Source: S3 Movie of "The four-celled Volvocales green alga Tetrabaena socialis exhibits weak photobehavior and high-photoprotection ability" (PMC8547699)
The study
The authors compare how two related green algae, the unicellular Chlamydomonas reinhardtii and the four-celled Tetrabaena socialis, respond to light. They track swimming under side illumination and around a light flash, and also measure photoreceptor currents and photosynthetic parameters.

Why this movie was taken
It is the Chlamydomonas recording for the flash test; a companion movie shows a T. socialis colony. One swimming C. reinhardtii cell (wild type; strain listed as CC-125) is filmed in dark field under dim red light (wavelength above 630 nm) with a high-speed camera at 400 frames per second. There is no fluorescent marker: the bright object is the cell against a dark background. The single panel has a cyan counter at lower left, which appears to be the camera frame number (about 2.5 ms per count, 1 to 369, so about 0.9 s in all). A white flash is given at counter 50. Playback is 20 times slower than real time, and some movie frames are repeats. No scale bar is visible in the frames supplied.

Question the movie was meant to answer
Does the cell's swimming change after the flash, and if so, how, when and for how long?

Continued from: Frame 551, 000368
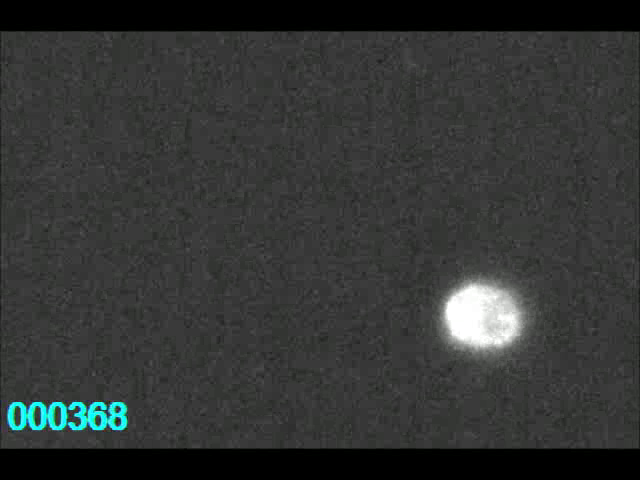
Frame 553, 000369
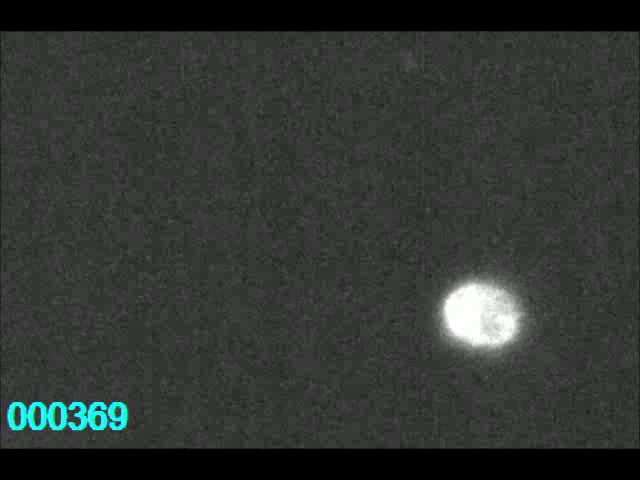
The cell has probably just finished a power stroke and is starting recovery in this last 2.5 ms, about 800 ms after the flash. Its forward surge has stopped: the body stays in place, or slips back by about 0.02 body lengths, close to the measurement limit. No cilium is clearly visible, but the timing fits, because the slips ending at 357 and 364 predict the next at 371 in a seven-count beat, with the body starting to slip just after 368.

The recording therefore ends with the cell in an ordinary breaststroke. It shows a temporary photoshock followed by gradual recovery, but it stops too soon to tell whether the slight shortfall in speed and the rocking would disappear. The role of ciliary calcium remains inferred from other work.

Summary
*Chlamydomonas* normally swims by breaststroke, its two cilia pulling the body forward. Before the flash (counts 1-49), this cell beat steadily at 57 per second, surging and slipping back slightly each cycle, and gained about 0.3 body lengths per beat, or 175 µm/s if it is 10 µm long. After the flash at count 50 it made one full stroke (to 57) and one weak stroke (to 64), then backed up rear end first, slowly at first and at a steady 35 µm/s from about 87, with its cilia held ahead of the body. The beat rose to 85-90 per second, then slowed gradually. This is photoshock. In other work, channelrhodopsin currents depolarise the cell, calcium enters the cilia through CAV2 channels, and the beat becomes symmetrical and undulating [PMC9700795]; this movie measures no current or calcium.

Backing slowed after about 210 and ended at about 248 (495 ms). The first forward strokes followed at once, with body rocking of 40-45°. A regular 57-per-second breaststroke was clear by 286-298, and speed climbed from about 70 to 140-160 µm/s by 313-369.

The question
Yes: the flash temporarily reverses swimming. The last forward gain ends at count 64, about 35 ms after the flash, and backward swimming continues to about 248, covering roughly 1.5 body lengths. Forward strokes resume from 249 (about 500 ms), and stroke size recovers mostly by 323-334 (680-710 ms), levelling off near 0.25 body lengths per beat.

The movie answers clearly for this cell: counts 1-49 give the baseline, 65-248 the reversal and 249-369 the recovery. The four-celled colony in the companion movie keeps advancing after its flash, so a flash does not simply push swimmers backward. The answer is only partial in general, because this is one cell, one flash and no unflashed control. The ciliary waveform is not fully resolved, and complete recovery is not established before the recording ends.

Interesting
1. The beat speeds up and then slows during the reversal: ciliary scatter and body rocking repeat about 85-90 times per second at 66-100, 82 at 95-133, 73 at 133-175, 68 at 175-214 and 57 at about 205-245, while backing speed stays near 35 µm/s from 87 to 207. Beat frequency may follow falling calcium gradually while the waveform switches near a threshold. Sure of the frequencies, unsure of the cause. Test: image beat and ciliary calcium together, varying flash strength and external calcium.

2. Rhythm recovers before propulsion and left-right balance: the beat is 57 per second by 286-298, but each stroke gains only 0.16 body lengths, and rocking shrinks from about 45° to 7° only by 313-326. The two cilia may differ in sensitivity to falling calcium; other work finds that calcium modulates them differently [PMC11098555]. Moderately sure of the order, unsure of the cause. Test: trace both cilia in many held cells, with a ciliary calcium sensor.

3. The cell resumes nearly its original heading: its path differs by only about 10° before and after reversal. Other work found randomised swimming angles on recovery, about half a second after a flash [PMC11621555], so this cell may be a chance case. Low confidence, since helical swimming alone can produce this difference. Test: track many cells in three dimensions, with and without flashes.

